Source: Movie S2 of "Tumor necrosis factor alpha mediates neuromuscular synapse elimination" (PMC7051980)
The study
The authors ask whether the cytokine TNFα, and its release from muscle cells, has a role in the development of the mouse neuromuscular junction. Part of the work uses light to stimulate cultured muscle cells.

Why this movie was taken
It is a test of the optogenetic method. C2C12 mouse myotubes (cultured muscle cells) were co-transfected with ChR2-mCherry, a blue-light-gated cation channel, and GCaMP6f, a calcium sensor that is brighter when calcium rises. Light of about 470 nm was given as 5 ms pulses at 2 Hz, 10 pulses per train (about 5 s), with 60 s intervals. Only the GCaMP6f channel is shown (excitation 488 nm, emission 500-550 nm), as a single panel in rainbow pseudo-colour, apparently with dark blue as low signal. Confocal microscope, 40x water objective; the methods state one picture per second. The file has 27 frames. No clock or scale bar is visible in the two frames checked, and when the light was given relative to these frames is not stated.

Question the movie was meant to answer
Does the GCaMP6f signal in these muscle cells change or not over the recording with blue-light stimulation, and if so where and when?

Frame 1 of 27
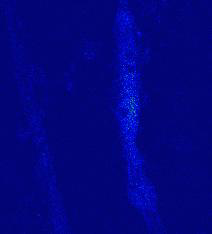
Two long C2C12 myotubes, multinucleate cells formed by fusion of myoblasts, lie side by side, and both appear to be near rest, with low cytosolic calcium. GCaMP6f is faint along the whole length of the brighter myotube and barely above background in its neighbour. That difference probably reflects how much plasmid each cell took up: in the companion recording of this same field, ChR2-mCherry is also three to four times stronger in the brighter myotube. The middle stretch gives the strongest GCaMP6f signal and is rich in ChR2-mCherry too, so thicker cytoplasm or higher expression is likely; slightly raised local calcium is not excluded.

In muscle, depolarisation normally starts at the nerve's acetylcholine receptors, and the voltage sensor Cav1.1 then makes RyR1 release calcium from the sarcoplasmic reticulum, until SERCA pumps it back. Here ChR2 stands in for the nerve: blue light opens it, cations (mainly sodium) enter, and the membrane depolarises. The test is whether 2 Hz pulses raise GCaMP6f, in which myotube, and whether the rise is cell-wide, as expected from a spreading depolarisation, or local.

Both myotubes carry ChR2-mCherry, so either could respond if lit. The 488 nm imaging light can also open ChR2, so this frame may not be a strictly unstimulated baseline.

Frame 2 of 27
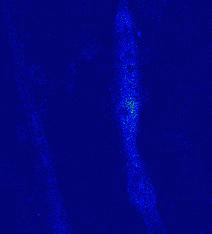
Both myotubes remain near rest, with no cell-wide calcium rise between these two frames (about 1 s apart if the stated frame rate holds). GCaMP6f along the brighter myotube and its dim neighbour is essentially unchanged. The slightly brighter, tighter grain in the brighter myotube's middle stretch is no larger than noise in so dim a signal.

That patch stays in the same place without spreading along the fibre. This favours a lasting feature, probably thicker or sensor-rich cytoplasm, over a brief release event, which in muscle would normally fade within a second. Slightly raised, steady local calcium is still possible.

The scan at 488 nm has not set off a visible calcium climb so far, although the companion recording shows plenty of ChR2-mCherry in this myotube. The scan therefore probably opens too little ChR2 to bring the membrane to threshold. ChR2-mCherry is also unbleached between these frames, which suggests that the stimulating light has not yet been given, so they serve as a provisional baseline.

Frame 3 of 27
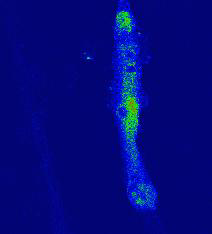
The brighter myotube's GCaMP6f signal jumps to about 2.3 times its earlier level within one frame interval, from the upper end through the middle stretch to the lower swelling. The companion recording places the stimulating light in this same interval: ChR2-mCherry loses about 70% of its signal along the same stretch, as bleaching would cause, while the myotube's lower tail and the neighbour keep theirs. A train of about 5 s fits here only if this interval is longer than the stated 1 s.

The jump stops just below the lower swelling, at the edge of the bleached stretch. The tail, which appears continuous with the swelling, and the unlit neighbour do not rise and are slightly dimmer. In other C2C12 myotubes, ChR2 opened in one small area raises calcium throughout the cell within 25 ms (PMC5593883), so this sharp stop argues against a depolarisation that spread along the membrane.

Calcium entry or release confined to the lit stretch is possible. So is a direct effect of the light on the fluorophores, for example a bleached mCherry product that shines in the GCaMP6f channel. A ChR2-mCherry-rich speck beside the fibre jumps too, and the upper end, ordinary at rest but rich in ChR2-mCherry, now stands out; both favour the second reading without proving it.

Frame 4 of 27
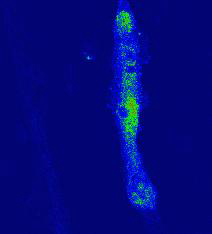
The brighter myotube holds its raised GCaMP6f signal, changing by only about 1% since the jump. The middle stretch, upper end and lower swelling stay high, so the fast rise has given way to a plateau about 1 s later at the stated rate.

Pulses are probably not topping it up, because ChR2-mCherry in the lit stretch bleaches no further and the train therefore seems to have ended by the previous frame. If calcium had been released once and cleared by SERCA, GCaMP6f should follow it down quickly, since the sensor itself lets go of calcium within tens of milliseconds in vitro (PMC5138832). A steady level needs either calcium kept high in the lit stretch, for example by slow reuptake in an immature myotube, or a light-made change in fluorescence that does not reverse.

The lower edge stays where it was, with no front moving into the tail. The dim rounded area beside the middle patch persists, as a nucleus or vacuole would, and the unlit neighbour stays low.

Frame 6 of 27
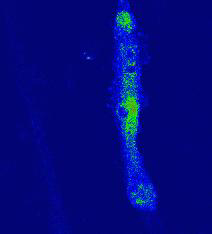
The brighter myotube still holds its raised GCaMP6f signal, now for about 3 s since the jump if the stated rate applies. The middle stretch, upper end and lower swelling differ from the earlier plateau only by flicker, with neither further build-up nor clear decay.

Continuing drive by the train is unlikely: ChR2-mCherry shows no further bleaching step, and in other C2C12 myotubes the ChR2 current ends 30-70 ms after a light pulse (PMC5593883). If the signal is calcium, something other than open ChR2 must hold it up, such as slow SERCA uptake or a leak left by strong light. The signal still ends at the edge of the lit stretch, which a light-made change in fluorescence would explain simply.

The fibre's outline and its dim areas, which may be nuclei, do not shift, so no contraction is visible. Many cultured C2C12 myotubes lack mature sarcomeres (PMC4650824), but little or no calcium rise would also leave the fibre still. The unlit tail and neighbour stay low.

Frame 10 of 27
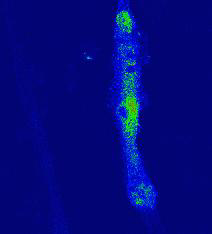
The brighter myotube is still holding its raised GCaMP6f signal, about 7 s after the jump at the stated rate and only about 2% lower. The same pattern remains in the middle stretch, upper end and lower swelling, and the small shifts at the peak of the middle patch come and go like noise.

The lower edge has stayed in place and softened only slightly, although the cytoplasm appears continuous from the swelling into the unlit tail. Free calcium and soluble GCaMP6f would be expected to mix across such a border, whereas a fluorophore fixed to membrane ChR2 would not. This strengthens the suspicion that part of the signal is a light-made change in fluorescence. Calcium held up locally, by slow SERCA uptake or by leak through a light-damaged membrane, remains possible.

The neighbour still shows no response, but it was not in the lit region, and its sensor signal is so faint that a small rise could go unseen.

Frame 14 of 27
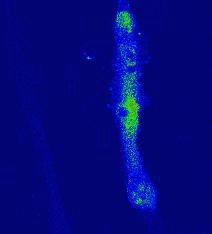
The brighter myotube's GCaMP6f signal stays on the plateau, about 11 s after the jump at the stated rate and still within about 2% of its first level. The middle stretch, upper end and lower swelling vary only as they flicker between neighbouring frames, and no wave or second rise appears.

If slow SERCA uptake after a finished train were the only process, a clearer downward drift should probably be showing by now. Calcium high enough to nearly saturate GCaMP6f could hide an early fall, and a leak could keep calcium up, but a lasting light-made change in fluorescence needs no continuing calcium supply. A focus shift is unlikely, because across the jump ChR2-mCherry kept its shape everywhere and its level in the unlit tail and neighbour.

The fibre shows no contraction. The tail and neighbour have crept up slightly since the jump but remain dimmer than before it, so this is not a response like that of the lit stretch.

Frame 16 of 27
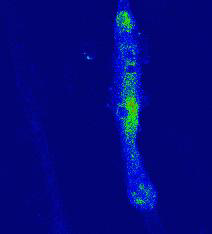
The brighter myotube keeps its GCaMP6f signal on the same plateau, about 13 s after the jump at the stated rate and about 3% below its first level. The middle stretch, upper end and lower swelling change only by flicker, so there is no clear sign of SERCA clearing the lit stretch, nor of a second rise.

The unchanging pattern fits calcium held high, a nearly saturated sensor, or a lasting change made in the fluorophores by the light. In the last two cases the brighter middle patch would mainly map where sensor or ChR2-mCherry is most abundant. The dim rounded area beside that patch stays at about two thirds of its surroundings, close to its contrast before the light and to that of ChR2-mCherry, so it is probably a fixed body that excludes both proteins, a nucleus or a vacuole.

The fibre shows no shortening, and the unlit neighbour stays below its level before the light.

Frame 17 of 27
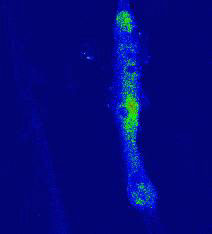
The brighter myotube did not visibly change its GCaMP6f signal over this interval, about 14 s after the jump at the stated rate. The middle stretch, upper end and lower swelling remain high, and the slightly weaker grain in places is within the flicker of the plateau, so it is not evidence that SERCA is clearing calcium. Calcium held high, a nearly saturated sensor and a light-made change in fluorescence all still fit.

The dim area beside the middle patch persists, as does a second one further up the fibre, which stays at about half the signal of its surroundings. That second area had the same contrast before the light and is equally dim in ChR2-mCherry. Both areas are therefore fixed bodies within the fibre, nuclei or vacuoles, and not places where calcium failed to rise.

The fibre does not shorten, and its unlit neighbour stays below its level before the light.

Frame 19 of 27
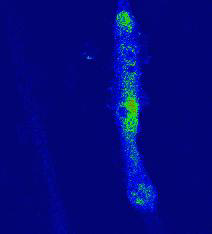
The brighter myotube's GCaMP6f signal did not visibly change over this interval and remains on the plateau, about 16 s after the jump at the stated rate. The middle stretch, upper end and lower swelling vary only by flicker, so neither net clearance by SERCA nor a fresh release shows. The hold is now about three times the length of a 5 s train, and because ChR2-mCherry shows no further bleaching step, the train itself cannot be what sustains it.

The border with the unlit tail is still in the same place, only slightly softer than at first. A calcium pool kept high for this long should spread into the tail unless it is removed there as fast as it arrives, so a change tied to the lit membrane proteins stays a strong alternative. A lasting local leak would also fit.

The two dim areas keep their positions, as nuclei or vacuoles would. The fibre does not shorten, and its unlit neighbour stays below its level before the light.

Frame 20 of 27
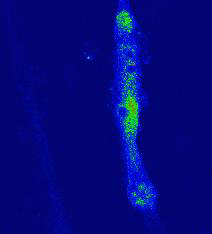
The brighter myotube's GCaMP6f signal did not visibly change over this interval and stays on the plateau, about 17 s after the jump at the stated rate. The middle stretch is slightly fuller, the upper end level and the lower swelling a little stronger, all within flicker. This is not evidence of a fresh release, and SERCA is still not visibly lowering calcium.

With trains 60 s apart, a second train would not be expected this soon, and ChR2-mCherry confirms it, because the lit stretch has bleached in one step only. Repeated trains therefore do not explain the hold. Lasting local calcium, a nearly saturated sensor and a light-made change in fluorescence remain possible.

The dim neighbour has crept up by about one sixth since just after the jump, but it is still dimmer than before the light. Slow calcium entry under the imaging light, or slow bleaching of its mCherry, could cause this; it is no match for the jump in the lit stretch.

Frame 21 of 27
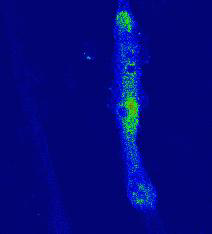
The brighter myotube's GCaMP6f signal did not change over this interval and stays on the plateau, about 18 s after the jump at the stated rate. The mean over the lit stretch is level; the upper end and the lower part of the middle patch are slightly fuller and the lower swelling slightly sparser. The regions do not fall together, so nothing here suggests that SERCA is starting to lower calcium through the fibre, nor does any region show a release of its own.

A nearly saturated sensor would hide the start of such a fall, most of all in the middle patch. A light-made change in fluorescence would simply persist, as this signal has done.

The dim area in the upper fibre keeps its place and its contrast, as a nucleus or vacuole would. The fibre does not shorten, and its unlit neighbour stays below its level before the light.

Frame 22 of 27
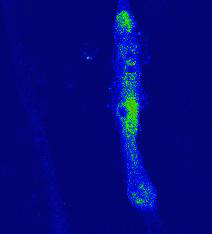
The brighter myotube's GCaMP6f signal eases down by about 1% and otherwise remains on the plateau, about 19 s after the jump at the stated rate. The upper fibre, the peak of the middle patch and the lower swelling are each slightly sparser, while the upper end is level. A fall this small is close to flicker, though it is in line with the slow loss of about 3% since the jump.

Such a loss is far too small to count as SERCA returning the myotube to rest. It could equally be mild bleaching of the fluorophore by the scan. Lasting local calcium, a nearly saturated sensor and a light-made change in fluorescence all still fit.

The dim area in the upper fibre keeps its position, the only feature that can be trusted at this resolution. The fibre does not shorten, and its unlit neighbour stays below its level before the light.

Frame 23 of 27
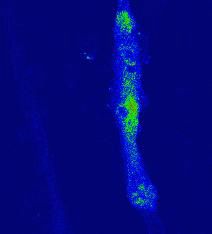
The brighter myotube's GCaMP6f signal did not visibly change over this interval and stays on the plateau, about 20 s after the jump at the stated rate. The upper part of the middle patch is slightly fuller and its lower part sparser, while the lower swelling is a little stronger. These small changes go in opposite directions and match earlier flicker, so they show neither SERCA clearing the fibre nor calcium moving along it.

The whole lit stretch is only about 3% below its first plateau level. The fluorophore is therefore not bleaching strongly under the scan, unless rising calcium offsets the loss. Lasting local calcium, a nearly saturated sensor and a light-made change in fluorescence still fit.

The dim area beside the middle patch keeps its place and contrast, as a nucleus or vacuole would. The fibre does not shorten, and its unlit neighbour stays below its level before the light.

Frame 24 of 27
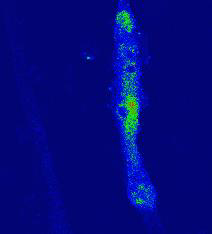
The brighter myotube's GCaMP6f signal did not visibly change over this interval and remains on the plateau, about 21 s after the jump at the stated rate. The upper end is slightly sparser, the lower swelling level, and the middle patch as strong or a little stronger. Because these regions do not move together and the differences match earlier flicker, they show neither SERCA clearing the fibre nor a local release in the middle patch.

The unlit neighbour and the myotube's own tail have been creeping up since the jump, by roughly a quarter and two fifths of their low levels, yet both remain dimmer than before the light. Over the same frames their ChR2-mCherry has been fading under the imaging light. The creep could be slow calcium entry through ChR2 opened by the scan, or a small gain in this channel as mCherry bleaches; the recordings cannot separate the two.

The fibre does not shorten.

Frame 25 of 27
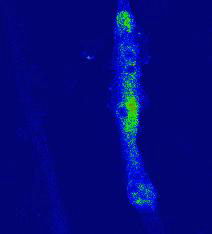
The brighter myotube's GCaMP6f signal did not visibly change over this interval and stays on the plateau, about 22 s after the jump at the stated rate. The middle patch is slightly weaker, both at its peak and in its lower part, and the lower swelling a little stronger, differences within earlier flicker. They show neither SERCA clearing the fibre nor calcium moving out from the patch.

If the signal is calcium and the sensor is not saturated, so long a hold probably needs more than one emptying of the sarcoplasmic reticulum. Calcium would have to keep entering across the membrane, or cycle between RyR1 release and SERCA uptake, and either process would have to stay within the lit stretch. A light-made change in fluorescence asks for neither.

The dim area beside the middle patch keeps its position, still fitting a nucleus or vacuole. The fibre does not shorten, and its unlit neighbour stays below its level before the light.

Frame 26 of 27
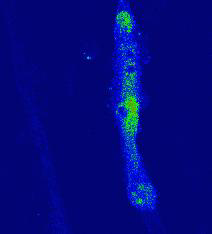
The brighter myotube's GCaMP6f signal did not visibly change over this interval and remains on the plateau, about 23 s after the jump at the stated rate. The upper fibre is slightly sparser, the lower part of the middle patch a little fuller, and the upper end and lower swelling about level. These differences are within earlier flicker, so they show neither SERCA clearing the fibre nor a new release.

The 488 nm scan is a weak candidate for holding the signal up. It produced no rise in the first two frames, and it also crosses the tail, where ChR2-mCherry was spared by the stimulating light, yet the tail stays dim. ChR2 current in other C2C12 myotubes ends within 30-70 ms of a pulse (PMC5593883). Calcium sustained locally by release or leak, a nearly saturated sensor, or a light-made change in fluorescence still fits.

The fibre does not shorten, and its unlit neighbour stays below its level before the light.

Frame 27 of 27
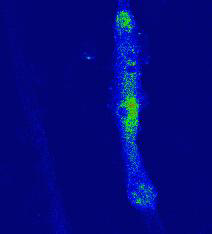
The brighter myotube ends the recording with its GCaMP6f signal still on the plateau, about 24 s after the jump at the stated rate. The upper end is slightly fuller, the lower swelling slightly sparser, and the rest level, so this frame gives no sign of SERCA clearing the fibre.

Across the movie, this myotube shows one fast GCaMP6f jump between frames 2 and 3, then a level that loses only 3-4% by the end, with no recovery, second rise or shortening. The jump coincides in time and place with the bleaching of ChR2-mCherry, so the stimulating light was almost certainly its trigger. Whether it reports calcium is less sure. The signal stops at the border of the lit stretch within one myotube and hardly spreads, unlike a membrane-wide depolarisation, and a ChR2-mCherry-rich speck outside the fibre jumped with it. Calcium raised and held locally, a light-made change in fluorescence, or both could explain this.

The unlit tail and neighbour crept up after the jump but ended dimmer than they began. A focus shift is unlikely, as ChR2-mCherry stayed sharp and in place.

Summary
In C2C12 myotubes, light-opened ChR2 takes the nerve's place. Cation entry depolarises the membrane, which is known in muscle to make Cav1.1 trigger RyR1 release of stored calcium, until SERCA pumps it back. GCaMP6f is meant to report the resulting cytosolic calcium.

In frames 1 and 2, one long myotube gave a weak signal, as if near rest, and its neighbour was barely detectable. Between frames 2 and 3, GCaMP6f in the brighter myotube rose about 2.3-fold from its upper end to its lower swelling. It then lost only 3-4% through frame 27, about 24 s later at the stated rate, with no recovery, second rise or shortening. The companion recording of this field shows ChR2-mCherry in both myotubes and a single loss of about 70% in the same interval and the same stretch. The stimulating light therefore fell there and then, and spared the neighbour and the brighter myotube's own tail, neither of which jumped. Both dimmed slightly at the step, then crept up without regaining their first level. Persistent dim areas in the fibre may be nuclei or vacuoles.

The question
Yes, GCaMP6f changes: it rises once, between frames 2 and 3, in the lit stretch of the brighter myotube, and remains raised through frame 27. The timing and place make the blue light almost certainly the trigger. The movie does not show that the whole rise is calcium released by depolarisation. In other C2C12 myotubes, lighting a small area raises calcium throughout the cell within 25 ms (PMC5593883), whereas here the signal stops at the light's border and stays there. A focus shift is unlikely, because ChR2-mCherry stayed in place and the unlit parts kept their level across the step. A control with ChR2-mCherry but no GCaMP6f, or with non-conducting ChR2, is not shown.

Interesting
1. The rise respects the edge of the lit stretch inside what appears to be one continuous myotube, and a ChR2-mCherry-rich speck outside the fibre jumps too. Calcium could be raised only locally, or bleached mCherry could leave a product that shines in this channel. Relief of energy transfer to mCherry alone seems too small: even a directly fused yellow protein-mCherry pair transfers only about 38% (PMC1995760), which would allow about a 1.6-fold gain. I am confident of the edge, unsure of the cause. Repeat with ChR2-mCherry alone, with a dead channel, and with calcium chelated.

2. The plateau outlasts the train, which had ended by frame 3, and hardly decays. Slow SERCA uptake, a leak after strong light, sensor saturation or an irreversible change in fluorescence could explain it. I am fairly sure it is real as a signal. Record until recovery, use a lower-affinity sensor, and compare extracellular calcium removal with RyR1 block.

3. The upper end was unremarkable in GCaMP6f at rest but stands out after the light, and it was already rich in ChR2-mCherry. More ChR2 could mean more calcium entry there, or more mCherry product. The companion TNFα-pHluorin recording also rises in one lasting step only within the bleached stretch of its cell, so the same control matters there. Confidence is moderate. Tag ChR2 with a non-fluorescent label and compare.

